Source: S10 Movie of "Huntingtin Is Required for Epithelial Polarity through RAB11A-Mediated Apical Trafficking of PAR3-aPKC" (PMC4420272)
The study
The authors ask what huntingtin, a scaffold for molecular motors, does in apical-basolateral polarity and lumen formation, using mouse mammary gland and 3-D cultures of MCF-10A and MDCK (dog kidney) cells. In Matrigel, MDCK cells grow into cysts, normally a single cell layer around a central lumen.

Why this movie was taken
It is part of the tests of microtubules and motors in membrane traffic. A 4-day MDCK cyst treated with siRNA against kinesin 1 (KIF5B), a microtubule motor, was incubated with FM4-64, a lipophilic dye that labels membranes and endocytic vesicles (4 µM, 30 min). The matching si-Control cyst is a separate movie. Single panel, greyscale, dye signal only; spinning-disk confocal, 60x objective, maximum intensity projection of 50 planes (spacing given as 0.6 µm in the caption, 1 µm in the methods). Stacks were taken every 5 min for 2 h, but this file has only 4 frames, so the real interval between them is not certain. No clock or scale bar is printed.

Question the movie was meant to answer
In a cyst treated with kinesin 1 siRNA, where is the dye found, and does its distribution change over time?

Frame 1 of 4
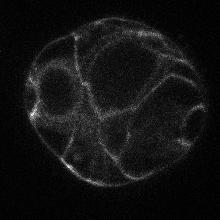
MDCK cells in this cyst are joined side to side, with basal surfaces facing the Matrigel. Normally their apical surfaces would enclose one central lumen, built by carrying apical membrane and proteins inward in vesicles. FM4-64 inserts into the outer leaflet of exposed membrane and enters cells by endocytosis, so dye supplied from outside should meet the basal surface and, below the tight junctions, the lateral contacts first. Any further inward movement would then report membrane traffic. Kinesin 1 moves mostly toward microtubule plus ends, and in other MDCK work KIF5B helps deliver cargoes such as p75NTR to the apical surface (PMC5082931); here the siRNA tests whether dye-laden membrane still moves without it.

At this point the strongest dye lies in the plasma membrane, outlining the basal perimeter, brightest along a few stretches, and the lateral contacts running inward. A faint haze fills parts of the cytoplasm, probably unresolved endocytic membrane, but distinct vesicles are scarce. The si-Control cyst starts with much the same balance of outline and interior signal, so initial labelling looks comparable. Its cells, however, already surround one central space, whereas here contacts meet in the interior beside a large dark space and a smaller haze-ringed oval. The oval could be a nucleus, a vacuole or a small lumen, and the large space a cell interior or a lumen; no apical or nuclear marker settles either. One frame cannot show whether knockdown caused this arrangement.

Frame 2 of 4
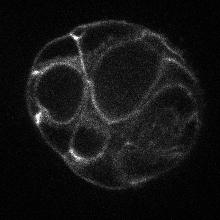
The cyst still holds its strongest FM4-64 at the basal perimeter and cell-cell contacts, with no stream of discrete vesicles moving inward. The brightest spots sit where lateral contacts meet the outer surface, and mean interior signal has risen only slightly relative to the outline. In the si-Control cyst at the same frame, interior signal already exceeds the outline, as the basal membrane dims and a dye band lines the single central space. Some endocytosed membrane has probably entered here too, but no shared apical band has formed.

The view has barely turned since frame 1, because the upper-left contact, left oval and large dark space can all be recognised. Dye now marks the borders of these spaces more clearly: the oval has a sharper, brighter rim and a wider outline, the large space is enclosed almost all round, and a small compartment appears beneath the oval with a bright crescent on its basal side. FM4-64 does not normally mark the nuclear envelope, so these are more likely separate lumens or large vacuoles than nuclei, although endocytic membrane packed around a nucleus remains possible. In other MDCK work, disturbed apical trafficking gives multiple lumens or intracellular vacuoles (PMC4822036). Several contacts below are no longer visible and the small compartment was not there before, so the focal level has probably also shifted, and new lumen formation is not established.

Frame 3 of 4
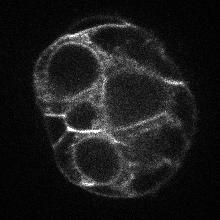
Membrane dye now builds up inside the cells: interior signal rises about one and a half fold while the outer outline barely brightens, and the haze is densest in the left-hand cells. Endocytosis therefore probably continues despite the siRNA, though I see no procession of vesicles inward. The internalised dye gathers around several rounded compartments rather than one central apical pole; in the si-Control cyst at this frame it lines a single central space. The strongest signal is a lateral contact running in from the basal surface and continuing along a small dark compartment, while much of the right-hand basal outline is faint. The pattern suggests traffic inward without one shared apical target, but two single cysts cannot prove that kinesin 1 loss is the cause.

The cyst seems to have turned by roughly 10 to 15 degrees and shifted. With that turn, the upper-left and small compartments fall where the previous frame's oval and small compartment should be, at similar sizes, so they probably persist; the lower-left one is new in view, and the central space does not match well. The si-Control cyst also turns, so rotation need not reflect knockdown, and I would not call the new compartment lumen formation or the brighter contacts new delivery. Dye-poor areas lie between the compartments and the basal surface in places, where nuclei could sit; this favours lumens or vacuoles, without excluding nuclei.

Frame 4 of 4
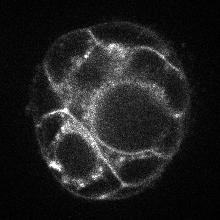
More FM4-64 now lies inside the cells than before, and it resolves into coarse puncta and clumps, probably clustered endosomes. They replace the smoother rim around the dark oval of the lower-left region, which a lateral contact bounds, and the brightest clump sits at its basal side; another patch lies in the upper cells next to a contact. Average interior signal now slightly exceeds the outer outline, so membrane uptake proceeds despite the siRNA, yet the dye remains spread among several sites. The si-Control cyst ends with most of its dye in thick bands around one central space and higher interior signal relative to its outline.

A broad hazy collar borders much of the large central space, with a thin membrane below. It resembles the band around the si-Control lumen, so a lumen with subapical vesicles is the likelier reading, and some apically directed traffic may persist; cytoplasm around a nucleus is not excluded. The lower-left oval likewise has dark, dye-poor wedges between its clumps and the basal surface, where nuclei could lie, so it may be a second small lumen or a vacuole. After a turn of about 25 degrees, both the central space and this oval match compartments of the previous frame, which argues for rotation of persisting spaces; the upper-left and small compartments no longer appear with clear borders, so focal level has probably changed too. The dark interiors look like one optical plane rather than a full projection.

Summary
MDCK cells in a cyst normally send apical membrane along microtubules toward one shared lumen. FM4-64 added outside enters surface membrane and is then endocytosed, so it can report that traffic. In this KIF5B-siRNA cyst, frame 1 shows the strongest dye in the basal perimeter and lateral contacts, with cytoplasmic haze and few distinct vesicles, a balance much like the si-Control cyst at its first frame. In frame 2 dye marks the borders of rounded dark compartments and the junctions between contacts and the outer surface. By frame 3 interior signal has risen about one and a half fold, and a lateral contact is brightest. In frame 4 the dye forms coarse puncta and clumps, probably endosomes, around a dark oval, and a hazy collar partly surrounds the large central space. Uptake therefore continues, but dye ends up around several compartments; the si-Control cyst gathers it around one central space from frame 2 onward. The frames fall within a 2 h recording at unknown times, and modest rotation with probable focus changes limits, but does not prevent, matching of compartments.

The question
In this cyst, dye begins mainly in basal and lateral membrane and stays there in all four frames, while more of it appears inside. Mean interior signal relative to the outer outline goes from about 0.6 to 0.7, 1.0 and 1.1. In the si-Control cyst the same ratio goes from 0.6 to 1.1, 1.4 and 1.4, and the dye lines one central lumen-like space. Inward redistribution thus occurs in both, but is smaller and less focused with the siRNA. No frame shows individual vesicles travelling inward. Apical delivery is not excluded, because the frame 4 collar resembles the control's band around its lumen. Haze from other depths, and the different shape of the two cysts, also affect the ratio; with one cyst each and no apical marker, the comparison fits a kinesin 1 requirement but cannot prove it.

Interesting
1. Several rounded, dye-bordered compartments coexist with dye-poor crescents beneath the basal surface. In the si-Control cyst such dye-poor areas lie between the basal outline and the band around the single lumen, where nuclei would be expected. The compartments are therefore probably small lumens or vacuoles rather than nuclei. Confidence is moderate; a DNA stain with podocalyxin and ZO-1 would distinguish them.

2. Clumps in the frame 4 lower-left region surround its dark oval and reach its basal side. Endosomes may cluster there when kinesin-driven transport is reduced. Clustering is clear, its cause uncertain; label EEA1, RAB11 and microtubules, compare more control cysts, and rescue with siRNA-resistant KIF5B.

3. The cyst hardly turns between frames 1 and 2, then seems to turn by about 10 to 15 and 25 degrees in the same direction. The si-Control cyst turns by about 25 to 30 degrees in each of its first two intervals, so collective motion appears to persist without kinesin 1. Confidence is moderate, because contacts also rearrange and the focal level may change; track labelled nuclei in full 3-D stacks with fixed beads in the Matrigel.

